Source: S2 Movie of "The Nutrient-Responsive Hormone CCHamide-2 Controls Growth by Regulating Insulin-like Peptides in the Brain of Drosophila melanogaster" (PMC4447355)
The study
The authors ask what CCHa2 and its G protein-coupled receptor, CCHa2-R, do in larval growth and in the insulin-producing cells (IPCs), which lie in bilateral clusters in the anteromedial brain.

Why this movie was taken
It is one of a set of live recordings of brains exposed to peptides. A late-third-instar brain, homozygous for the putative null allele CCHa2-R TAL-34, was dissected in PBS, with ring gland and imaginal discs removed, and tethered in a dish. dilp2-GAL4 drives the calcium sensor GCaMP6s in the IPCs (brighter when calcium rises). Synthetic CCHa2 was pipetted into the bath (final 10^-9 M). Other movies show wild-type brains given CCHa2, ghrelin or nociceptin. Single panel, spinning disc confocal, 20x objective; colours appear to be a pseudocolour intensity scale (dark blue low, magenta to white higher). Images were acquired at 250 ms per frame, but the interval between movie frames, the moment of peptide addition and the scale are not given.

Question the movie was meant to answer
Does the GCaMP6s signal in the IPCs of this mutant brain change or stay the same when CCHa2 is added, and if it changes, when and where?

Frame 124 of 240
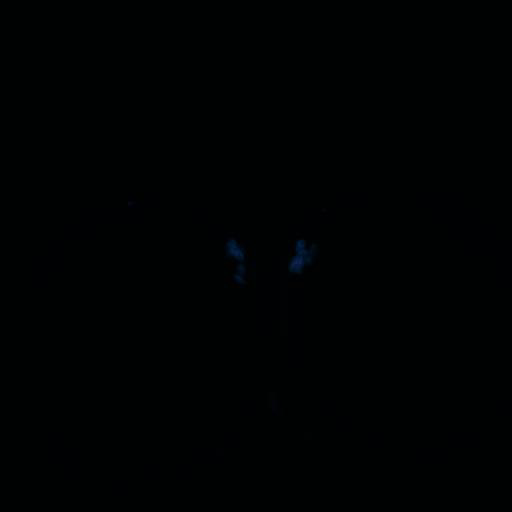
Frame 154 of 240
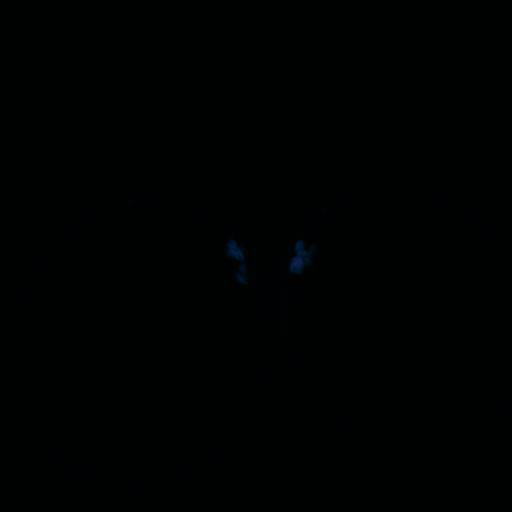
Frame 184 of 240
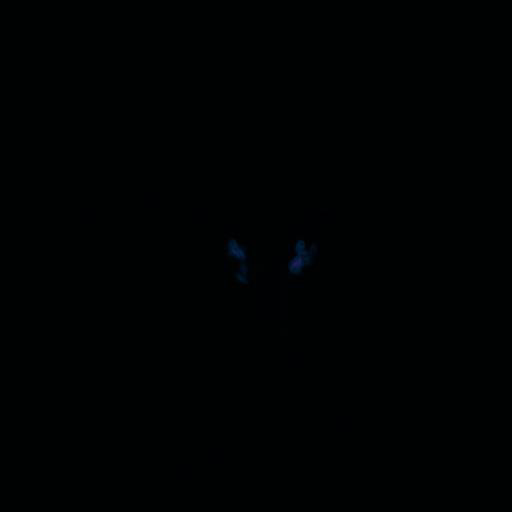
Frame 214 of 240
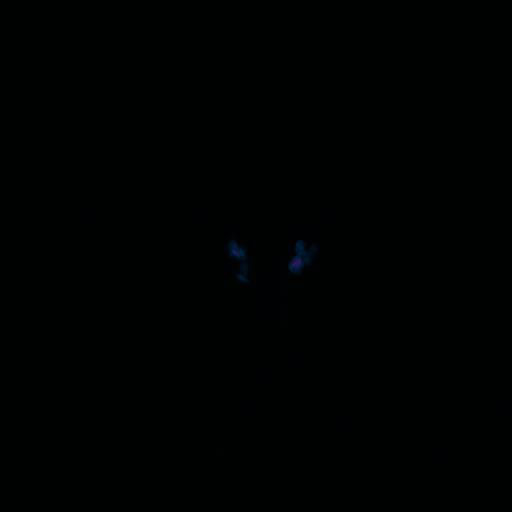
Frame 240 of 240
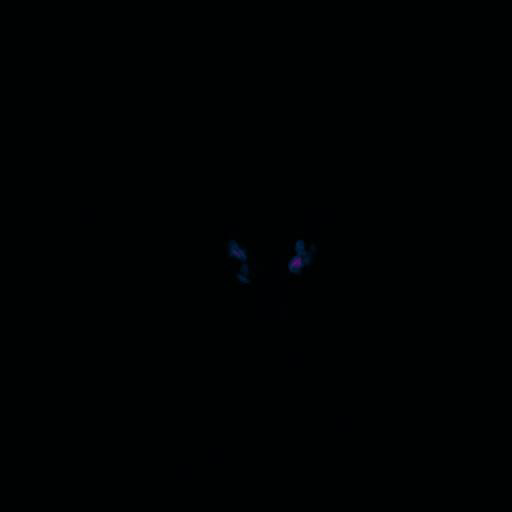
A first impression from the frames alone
Slow, unequal late GCaMP6s gain in IPCs of both clusters of a receptor-mutant brain. Seen: after a low period (about frames 103-171), the brightest cell regains a peak at frames 178-185. With dips, the peak grows to its strongest late level at frame 240. The opposite cluster's upper cell forms a small peak by frames 214-240. The brightest cell's touching neighbour hardly changes. Bleaching would lower the signal, so it cannot cause the gain. Inference: this could be weak activation through another receptor (for example the paralogous CCHa1-R), residual function of the putative null allele, late spontaneous activity, cell stress in PBS, or slow movement into focus. The gain is still increasing when the movie ends, so its full size is unknown.

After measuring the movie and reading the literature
Insulin cell brightens late without peptide receptor
In one fly brain lacking the receptor for a growth hormone, one insulin-producing cell brightens late in the recording, but only back to about its own starting level, and one of two normal brains given an unrelated peptide brightens late even more, so this need not be a response to the hormone.

Vehicle-treated mutant brains, a calcium-insensitive reference and focus data would settle this, and none is deposited. What follows concerns one mutant brain and three wild-type movies.

Without its receptor, the hormone CCHa2 should leave insulin-producing cells (IPCs) silent. The first reader saw one cell regain brightness late in a mutant brain, with a smaller gain opposite, and listed causes from another receptor to focus.

The gain is in the pixels. After inverting the pseudocolour, the brightest right cell rises from 0.278 (sd 0.009; frames 140-171) to 0.346 (231-240), with a maximum of 0.392 at frame 239. The late mean is still 7% below the cell's level at frames 20-34. The frame 178-185 'peak' is a small step, no larger than humps at 88 and 142. Humps near 213, 226 and 239 look like events, but 0 of 3 pass a uniform detector; their added light does fall mainly in one soma.

The two sides need different caution. The right cluster moves only about 0.1 px from frame 210. The left slides about 2 px after frames 150-171 and changes outline, and its 24% gain levels off near 223; movement probably explains much of it. Focus could also contribute on the right, because the bright area narrows as it brightens.

Is it a response to CCHa2? One of two control-peptide brains, given ghrelin, shows a larger one-sided late gain (peak +50%, cluster mean +59%) without lateral movement; the other, given nociceptin, has none. In the mutant, the same right cell also rises at frames 19-26, before the disturbance at about 33-35, although that footprint matches the late ones only moderately (0.41-0.44) and the cluster was moving. CCHa2-independent, uneven IPC activity is the best account for the right cell, at about 65%. That it is calcium, and spontaneous, is inferred.

The paralogue idea is possible: CCHa2 activates CCHa1-R with EC50 4.86 nM in CHO cells, and the bath held 1 nM. The ghrelin brain makes it unnecessary; I give it 5%. Residual receptor function is very unlikely, since TAL-34 stops at residue 89.

The paper says mutants showed no such increase, correct relative to the large wild-type response. Its Fig 6A stills and Fig 6B mean trace nonetheless show late drift, to about +0.15 in mutants, with controls turning up too, and S6 Fig shows wide spread. Spontaneous, uneven IPC activity is described in adults. The drift is thus already plotted and probably ordinary.

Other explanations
1. Slow movement into focus. Left cluster: a major part, about 60%. It moves and changes outline; a rigid shift alone lowers the residual from 0.026 to 0.019, and a further scale of 1.18 is still needed. Right cell: about 25%. For: narrowing half-maximum area, fading spot and tract. Against: no lateral motion, neighbour +7% against +24%.

2. CCHa2 acting through CCHa1-R: about 5%. For: CCHa2 activates CCHa1-R in CHO cells with EC50 4.86 nM, so 1 nM is below but near the active range; nociceptin shows no late gain. Against: a delay of about 5 min and the larger gain with ghrelin in 1 brain.

3. Residual CCHa2-R function: about 1%. TAL-34 frameshifts at residue 62 and stops at residue 89.

4. Stress or calcium loading in PBS: cannot be separated from spontaneous activity; a possible cause within the best explanation.

5. Bleaching, global display rescaling, spliced frames: they do not make the gain. Bleaching only lowers signal; background stays at 0.0078, no frames are duplicated, and cells do not change by one common factor.

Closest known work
Nearest: PMC4447355 (source, opened). Same recordings; Fig 6B plots the late upward drift in mutant and control groups as means, without comment. Left as new: only the cell-level description of one brain (one cell carries most of the right-cluster gain; left side confounded by movement).

PMC11893105 (opened at passages): adult IPCs, patch clamp with GCaMP6m. Spontaneous baseline calcium rises match action potentials, bursts give larger and longer rises, IPCs are heterogeneous. Same: unequal unstimulated IPC calcium. Different: adult, not an explanted receptor mutant.

PMC11778929 (opened at passages): adult IPC baseline firing varies from 0 to 1.4 Hz between cells in glucose-free saline. Different: adult in vivo electrophysiology.

PMC3533232 (opened): CCHa2 activates CCHa1-R (CG30106), EC50 4.86 nM, CHO cells. Bears on a rival only.

PMC5055474 (opened at passages): larval IPC GCaMP3 preparations respond to leucine; saline without amino acids gives no increase. This counts mildly against a universal late rise; saline and sensor differ.

PMC4210815 (opened at passages): about 5 GCaMP-bright larval IPCs per lobe on yeast food, about 1 on plant food; stills only.

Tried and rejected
Discrete late transients: not supported by a uniform detector, 0 of 3, so my earlier reading of the gain as clear events was narrowed. The detector does find large events elsewhere (nociceptin frame 80, wild-type CCHa2 frames 81 and 95), so it works, but it cannot score humps on a ramp or at the movie's end.

Synchrony between hemispheres: high-passed correlation of bright right cell with left upper cell at 171-240 is 0.05; with its own upper neighbour 0.46.

Timing peptide addition from whole-frame differences failed; the disturbance is seen only in cell traces and the frame differences at 35-66.

Fixed boxes on the left cluster were abandoned because it drifts. The tracker for a dim side cell jumped to the bright cell; discarded. Positive control: the decoding finds the strong wild-type CCHa2 response, about +2 ΔF/F0 although clipped. The first brightened view missed the cells because of crop coordinates.

